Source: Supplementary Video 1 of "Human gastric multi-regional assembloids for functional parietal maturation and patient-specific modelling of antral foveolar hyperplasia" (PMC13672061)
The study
The authors grow epithelial organoids from stomach biopsies (fundus, body, antrum) of paediatric patients and test whether many organoids placed together in a collagen I gel can be built into larger structures, called single-region assembloids (SRAs) when all come from one stomach region.

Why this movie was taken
It is part of setting up the culture method, comparing gel concentrations. Three wells of a 24-well plate are shown side by side, labelled by collagen I concentration: 0.75 mg/mL (left), 2 mg/mL (centre), 4.5 mg/mL (right). Imaging is label-free phase contrast, with no fluorescent marker. According to the methods, whole organoids were freed from Matrigel, mixed into collagen I, plated as a ring in an ultra-low-attachment well, and the set gel was detached with medium so that it floats. SRA cultures run for 10 days; the period filmed, frame interval and stomach region are not stated. No scale bar or clock is visible in the frames supplied.

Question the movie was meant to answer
How do the gel and the organoids in it behave over time at each collagen concentration, and do the three wells differ?

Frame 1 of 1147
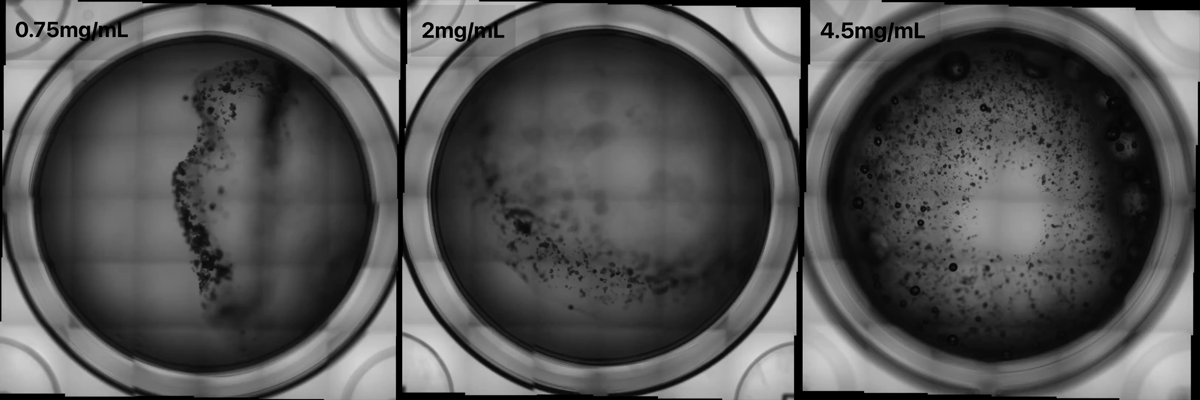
These wells hold epithelial organoids from human stomach, each a closed, usually hollow ball of polarised cells that scatters light and so looks dark, embedded in collagen I. Gastric organoids normally face their apical side to the lumen and their basal side to the matrix. Once moved from laminin-rich Matrigel into collagen, the basal cells can grip fibrils, probably through integrins such as α2β1, and pull with actomyosin. No fibroblasts were added, so any active contraction would have to come from the epithelium. Because the gel floats, nothing anchors it against that pull. Collagen concentration sets fibril density and stiffness, so the experiment asks when many organoids can together compact and reshape their matrix, and perhaps meet and fuse.

The organoids are still mostly discrete, but the starting geometries already differ. At 0.75 mg/mL they crowd into a narrow, bent strip, touching in clumps within a faint translucent gel. At 2 mg/mL they lie along a looser arc, many out of focus and so at different depths. At 4.5 mg/mL they remain dispersed around a sparse centre, close to the plated ring; the larger dark-rimmed circles are probably air bubbles. One frame cannot tell whether the soft gel's strip reflects early contraction or collapse on detachment.

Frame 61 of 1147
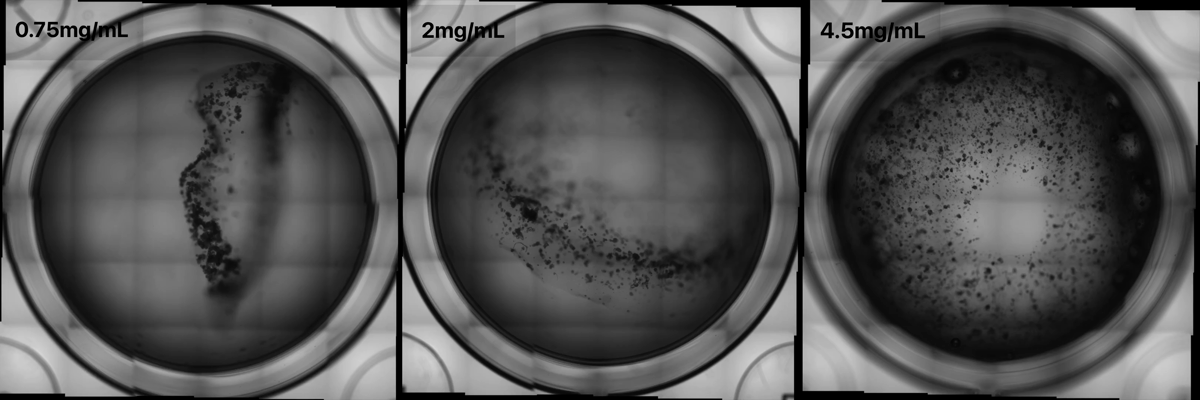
The softest gel is tightening slowly while its organoids remain separate. At 0.75 mg/mL, the lower end of the organoid strip draws upward and its outer margin moves slightly inward, bringing clumped organoids closer together. The blurred band beside it meets the strip at that end, so the earlier "strip" is probably one limb of a collapsed ring whose other limb lies out of focus. Gradual shortening fits basal cells pulling on sparse, compliant fibrils, but folding or tilting of a floating gel could produce the same outline; local crowding does not yet show epithelial fusion.

At 2 mg/mL, the whole arc is carried toward the well centre by about a twentieth of the well's width, almost all of it before frame 17, and then stops. Its organoids keep their order and more of them come into focus, so this is a floating gel sliding and settling as one piece; epithelial traction would act slowly and draw neighbours together. At 4.5 mg/mL, the organoids make only a much smaller joint shift and hold their spacing around the open centre, as expected if the denser network resists them. Many dark-rimmed circles have vanished there, supporting their identification as bubbles.

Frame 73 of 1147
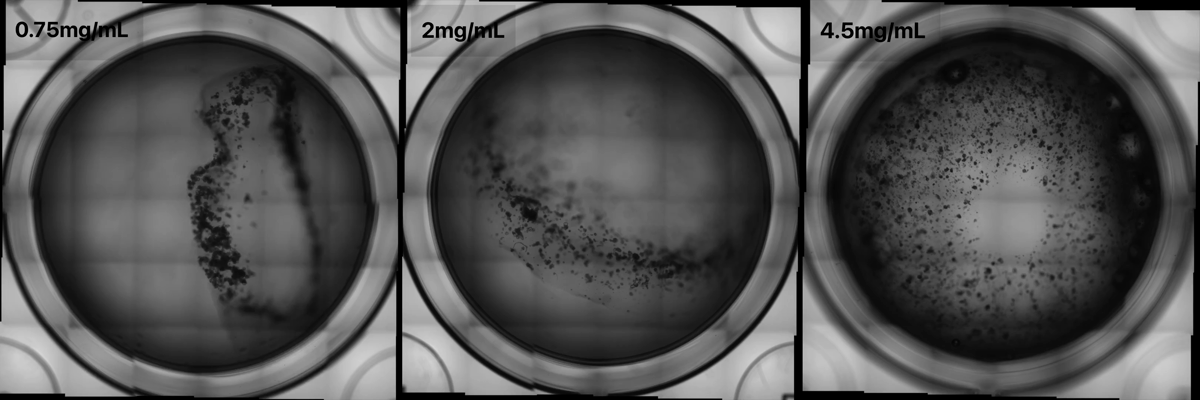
The softest gel is unfolding rather than compacting. At 0.75 mg/mL the blurred limb swings away from the organoid-rich limb and comes closer to focus, and a band now joins the two at their lower ends, so the gel reads as a collapsed ring opening into a long loop. The clumps on the organoid-rich limb keep nearly the same neighbours while that limb shifts toward the opening, which means the gel carries them as passengers. The lower end drops back most of the way it had risen. The opening is abrupt, over within about six to twelve frames after a slow drift of sixty, which fits a floppy floating sheet slipping and settling under gravity or medium movement better than steady actomyosin pulling. Cell traction could still add tension, but it cannot be separated out here. This weakens my earlier reading of tightening: the shortened strip was probably mostly fold and tilt.

At 2 and 4.5 mg/mL the organoids hold their positions, so neither gel shows measurable contraction over this interval.

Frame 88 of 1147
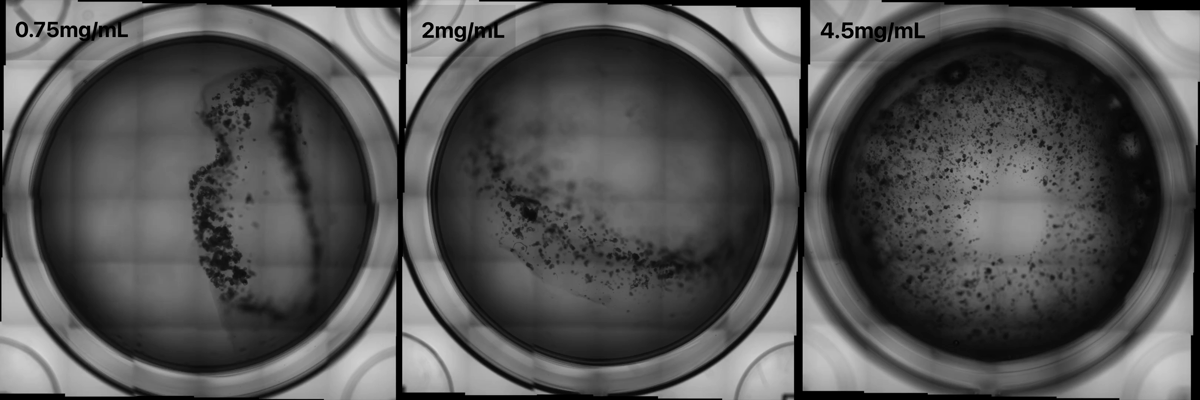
The softest gel has come almost to rest, so the unfolding has paused rather than continued. At 0.75 mg/mL both limbs of the loop and the band joining them keep their places to within a barely measurable drift, and clumped organoids, including those around small clear gaps in the lower half, keep the same neighbours. A stop after the earlier rapid opening supports passive slipping and settling of a floppy gel. Epithelial traction may still be acting, but too slowly to show over this interval. The persistent gaps and outlines show contact between organoids without visible merging, which would require their epithelia to breach the intervening collagen and rejoin.

At 2 mg/mL the arc keeps its shape, and at 4.5 mg/mL the organoids keep their spacing around the open centre. With no measurable compaction in any well, this interval cannot rank the gels by contraction; the differences so far remain mainly ones of gel shape and handling.

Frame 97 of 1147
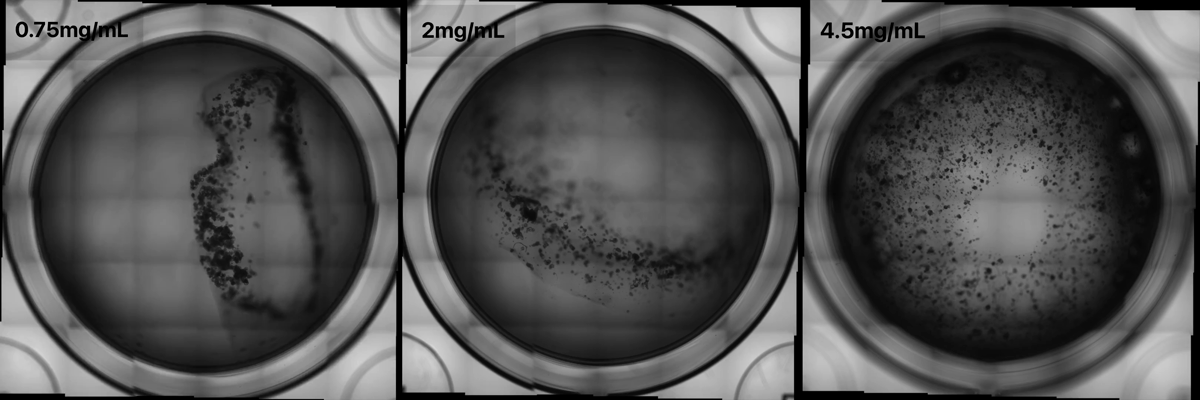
None of the three gels visibly changes shape over this interval, so the organoids' net pull, if any, is too small or too slow to move the collagen measurably. At 0.75 mg/mL the clumped organoids keep their neighbours and the small gaps between them, and both limbs of the loop stay in place. The overall brightness change there is illumination, not a change in tissue density. The longer this rest lasts after the abrupt opening, the better passive unfolding explains that earlier movement.

A faint, straight edge of nearly organoid-free material, probably collagen, still runs beyond the loop's lower end toward the well wall. The organoid band may therefore not mark the full extent of the gel, and contact with the wall could be helping to hold it still.

The 2 mg/mL arc and the dispersed 4.5 mg/mL organoids also hold their spacing, so there is still no difference in contraction to rank.

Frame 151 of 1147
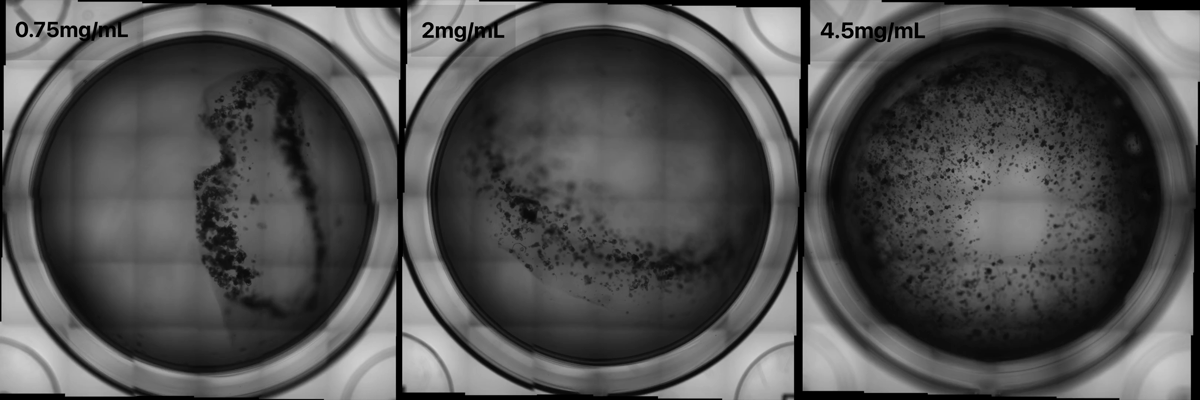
The organoids still produce no clear compaction in any gel, and most of the movement there looks passive. At 0.75 mg/mL the organoid-rich limb drifts slightly toward the loop's interior while its clumps keep their neighbours and gaps. The opposite limb comes a little more into focus and shifts the same way by a similar amount, most along its middle and hardly at all at its lower corner. A contracting ring should draw both limbs inward, so a shift of the whole loop in one direction fits residual settling better. The two ends do come together by about 1%, barely above what can be measured, so weak epithelial traction could be hidden beneath the drift.

At 2 mg/mL the arc and the faint gel edge below it persist, with no shortening. At 4.5 mg/mL the organoids keep their spacing and the open centre keeps its size, while a dark-rimmed bubble near the upper edge fades, probably as its gas dissolves or escapes. The cells may still be attaching to fibrils and building tension, but that cannot be seen at this scale.

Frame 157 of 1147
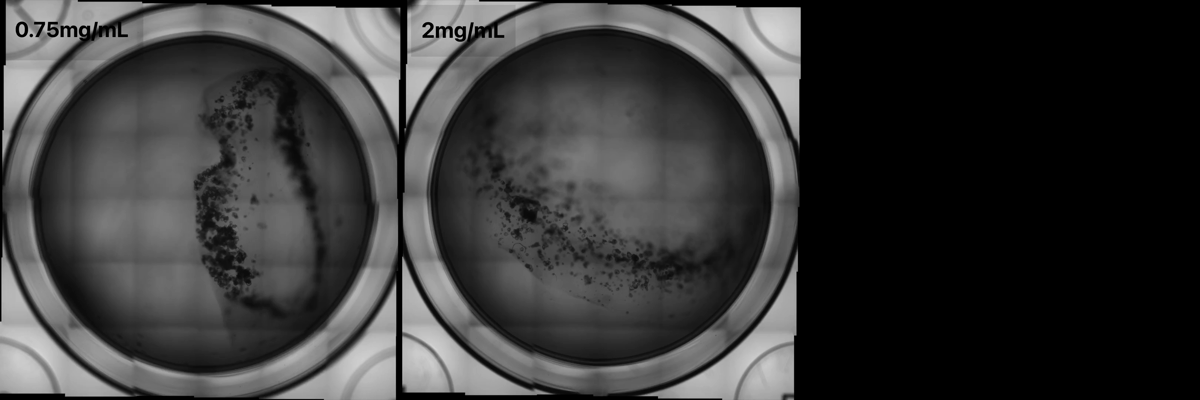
The organoids in the two wells still visible cause no measurable change in their gels. At 0.75 mg/mL the clumps keep their neighbours and gaps and both limbs of the loop stay in place, so the slight drift seen earlier has not grown into sustained contraction. At 2 mg/mL the arc keeps its length, width and faint gel edge. Any traction by the basal cells remains below what these views can resolve.

The 4.5 mg/mL well goes blank, label included, which is a gap or end in that recording and says nothing about the gel or its cells. When last seen, its organoids were still dispersed around an open centre of unchanged size. That is compatible with a dense network resisting their pull, but equally with cells that had not yet begun to pull hard. Unless the view returns, the stiffest gel can be compared with the others only over this early, quiet period.

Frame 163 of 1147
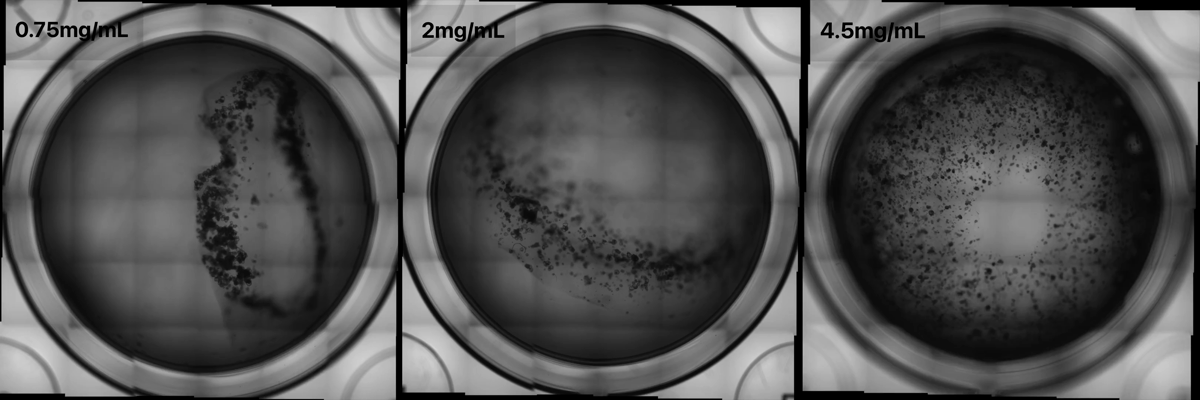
The 4.5 mg/mL gel has not compacted while it was out of view. Its organoids reappear as the same small, separate bodies in the same places around the open centre, with no gel margin visibly pulled in from the well wall. The blank was therefore a gap in that recording and not its end, so the three-way comparison can continue. The dense collagen still holds the organoids apart, either because it resists their traction or because they are not yet pulling hard. Those that lie close together already did so before the gap, so they were plated that way or met earlier.

The softer gels also stay at rest over this short interval. At 0.75 mg/mL the clumps keep their neighbours and the loop its outline, and at 2 mg/mL the arc keeps its length and faint edge. The organoids' spacing still differs between wells mainly because of how each gel was laid down and folded, with no contraction yet to rank.

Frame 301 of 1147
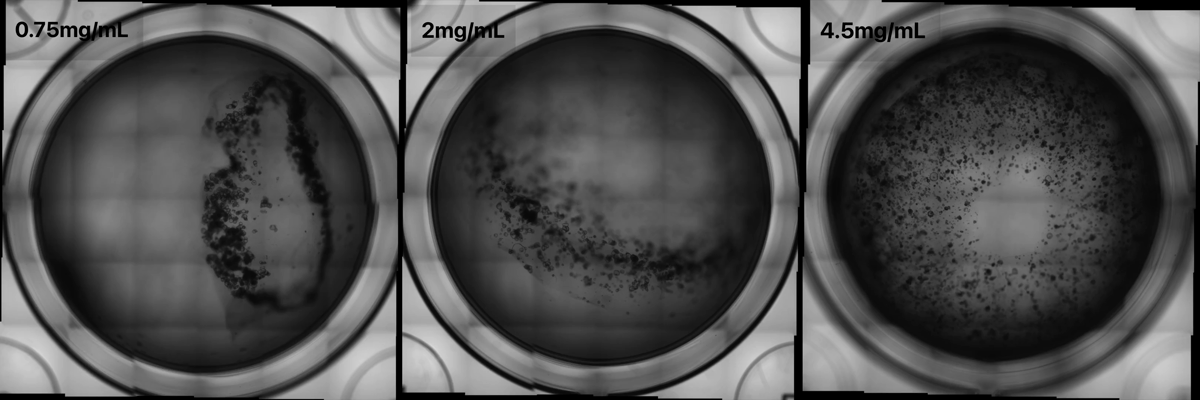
The epithelium itself now changes: some organoids open or enlarge a lumen. At 4.5 mg/mL, a few bodies that were solid dark balls become dark rims around clear centres, and one widens by about half, while many neighbours in the same gel look unchanged, so focus alone is an unlikely cause. At 0.75 mg/mL clear centres in the upper part of the loop also widen, though there settling also improves focus. This fits polarised cells secreting ions and fluid into the lumen, with proliferation adding to the wall. Clumped organoids keep their outlines, so their epithelia have not visibly fused.

The softest gel moves in two ways. Both limbs and the isolated organoids between them creep the same way by a similar amount, so the loop slides and keeps its width. Meanwhile its upper and lower ends approach each other, shortening it by about 4 to 5%. Sliding cannot do that; epithelial traction could, although further tilting or folding of a soft gel remains possible. The notch on the organoid-rich limb deepens a little.

The 2 mg/mL arc keeps its length, and organoids at 4.5 mg/mL keep their spacing around the open centre, so neither gel visibly compacts.

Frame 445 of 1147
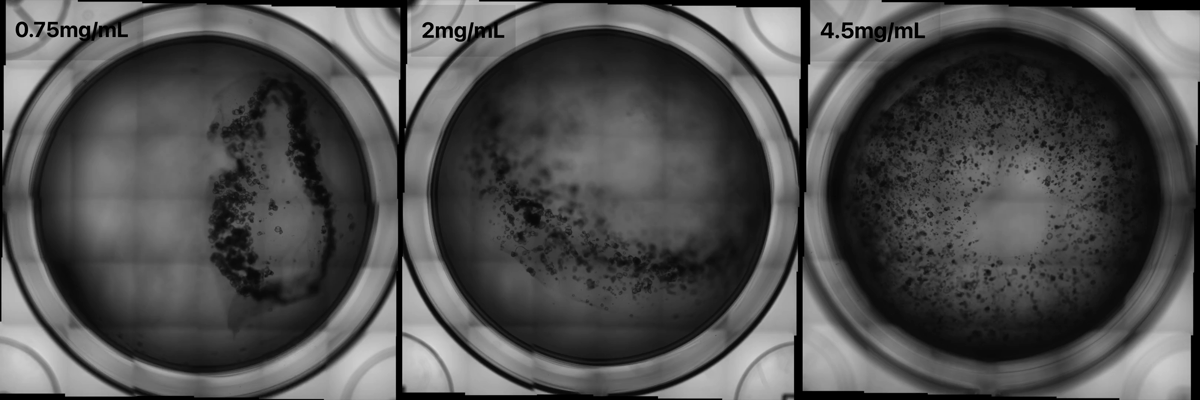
The softest gel is now compacting in both directions, though still modestly. At 0.75 mg/mL the ends of the loop keep approaching each other, by about 4% over this interval, and the loop now also narrows by about as much. The outer margin of the organoid-rich limb creeps inward steadily and travels somewhat farther than the isolated organoids inside the loop, which shift the same way. Uneven movement is expected if basal cells on many crowded organoids pull on shared fibrils, draw them together and leave the collagen denser. The opposite limb does not come in sideways, but it shortens along its length, so both sides of the loop take part. Sliding or rolling of the band may still add to the sideways movement.

The clumped organoids keep their neighbours and separate outlines, so nearness has not visibly become epithelial fusion. Clear centres in some upper organoids widen slightly more, as do a few at 4.5 mg/mL, which fits continued filling of their lumens.

The 2 mg/mL arc makes a small shift as one piece without shrinking, and the 4.5 mg/mL organoids keep their spacing around the open centre. Any difference so far favours the softest gel.

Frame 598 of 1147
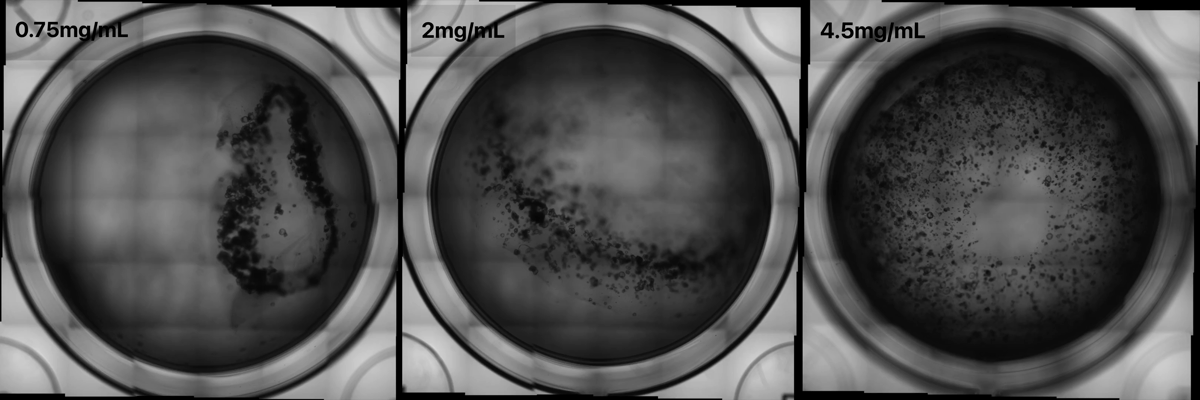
The softest gel is compacting faster, most likely because its organoids are pulling on shared collagen. At 0.75 mg/mL the upper end of the loop moves down while the lower end moves up, and the outer margin of the organoid-rich limb moves inward about twice as far as the isolated organoids inside the loop. Sliding would carry these parts together, so this steady convergence from several sides strengthens the case for active shortening. Tilting or rolling could still add to it. The opposite limb hardly moves sideways, yet it shortens along its length by about 8%, much as the organoid-rich limb does, so its organoids are probably pulling too. In a sparse, floating network, small basal tractions can add up, drawing in fibrils and organoids together.

The clumps tighten with much the same neighbours and mostly separate outlines, so epithelial fusion is still not visible.

The 2 mg/mL arc drifts slightly toward the well centre and begins to draw in by about 2%, while organoids at 4.5 mg/mL keep their spacing. This fits greater matrix resistance, though unequal organoid crowding could also contribute.

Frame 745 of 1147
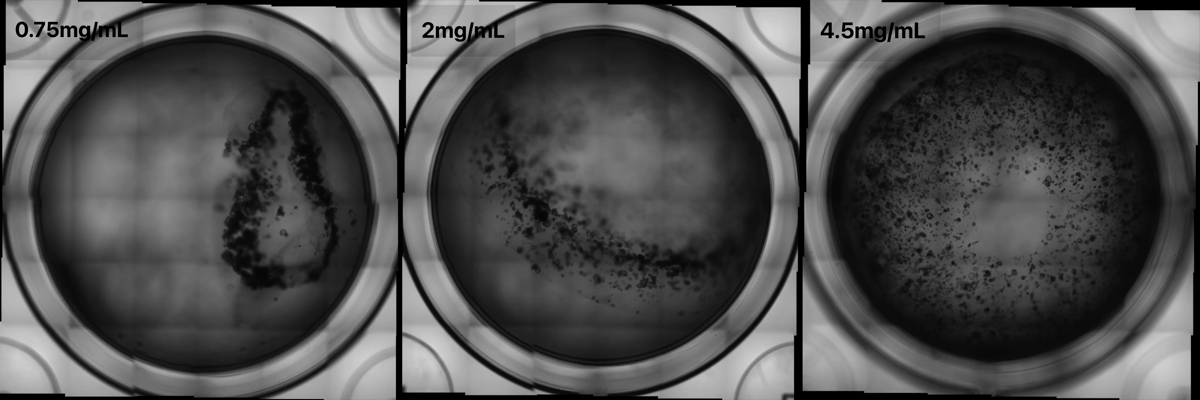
The softest gel keeps compacting, slowly and without steps, which is what sustained pull by basal actomyosin would produce in a weak floating network. At 0.75 mg/mL both ends of the loop move toward each other again, and the outer margin of the organoid-rich limb moves inward about twice as far as the isolated organoids inside the loop. The same pattern recurring over a second long interval makes active shortening more likely than settling, though some rolling of the limb remains possible.

Fine, faint lines cross the lower interior of the loop, so a thin collagen sheet probably spans it and carries those isolated organoids. The lines may be folds or fibrils aligned under tension. The opposite limb stays almost fixed sideways but again shortens along its length, by about 5%, so only the sideways part of the compaction is lopsided. Packed organoids keep mostly separate outlines and small gaps, with no clear epithelial fusion.

The 2 mg/mL arc continues its slight inward shift and draws in by about another 2%, and the 4.5 mg/mL organoids keep their spacing, consistent with stiffer matrices resisting similar forces.

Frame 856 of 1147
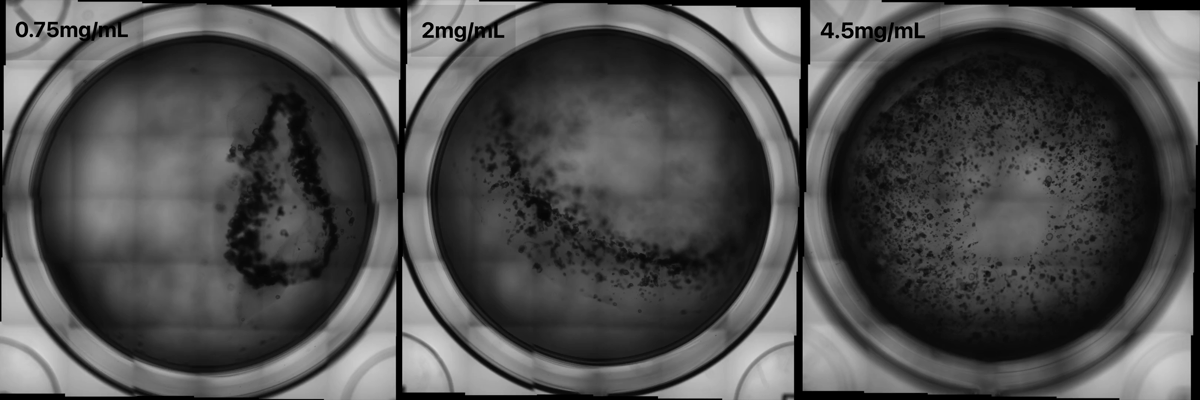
The organoids in the softest gel keep drawing their matrix in at much the same rate, so the smaller total reflects a shorter interval. At 0.75 mg/mL the outer margin of the organoid-rich limb creeps inward and the two ends approach each other, without jumps, while the isolated organoids inside the loop stay nearly still. The opposite limb now also edges toward the interior, so the limbs close from both sides. Sliding of the whole loop cannot explain that, and rolling of one limb explains it less well than shared tension.

A faint translucent fringe lies outside the organoid-rich limb, probably organoid-poor collagen, so the dense band understates the gel's extent. The cells may be compacting the gel mainly where they are crowded, since their traction would add up there. Small gaps and bumpy outlines persist among the clumps, so tighter packing still shows no clear epithelial fusion.

The 2 mg/mL arc draws in by only about 1% and the 4.5 mg/mL organoids keep their spacing, so the difference between gels remains.

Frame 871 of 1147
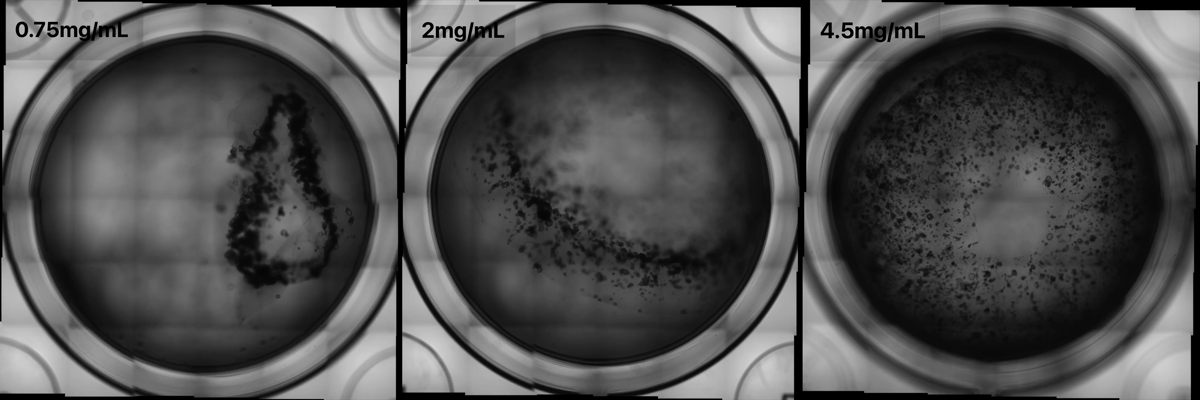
The organoids in the softest gel go on drawing it in even over this short interval, though by only about 1 to 2%, too little to notice by eye. At 0.75 mg/mL the upper end edges down, the lower end edges up and the organoid-rich limb creeps inward, each barely. That is about what the rate of the earlier long intervals predicts for so brief a span, so the pull has not paused. The gel does not spring back either: its compacted shape is maintained by continuing basal tension or because the collagen has already been permanently rearranged.

A few organoids lie outside the dense band, including a blurred one beside the organoid-rich limb and small ones near the faint edge below the loop. They stay almost in place, which suggests organoid-poor collagen holds them there, although bodies resting on the well floor would look equally still.

The 2 mg/mL arc barely changes and the 4.5 mg/mL organoids keep their spacing, so the difference between gels stands.

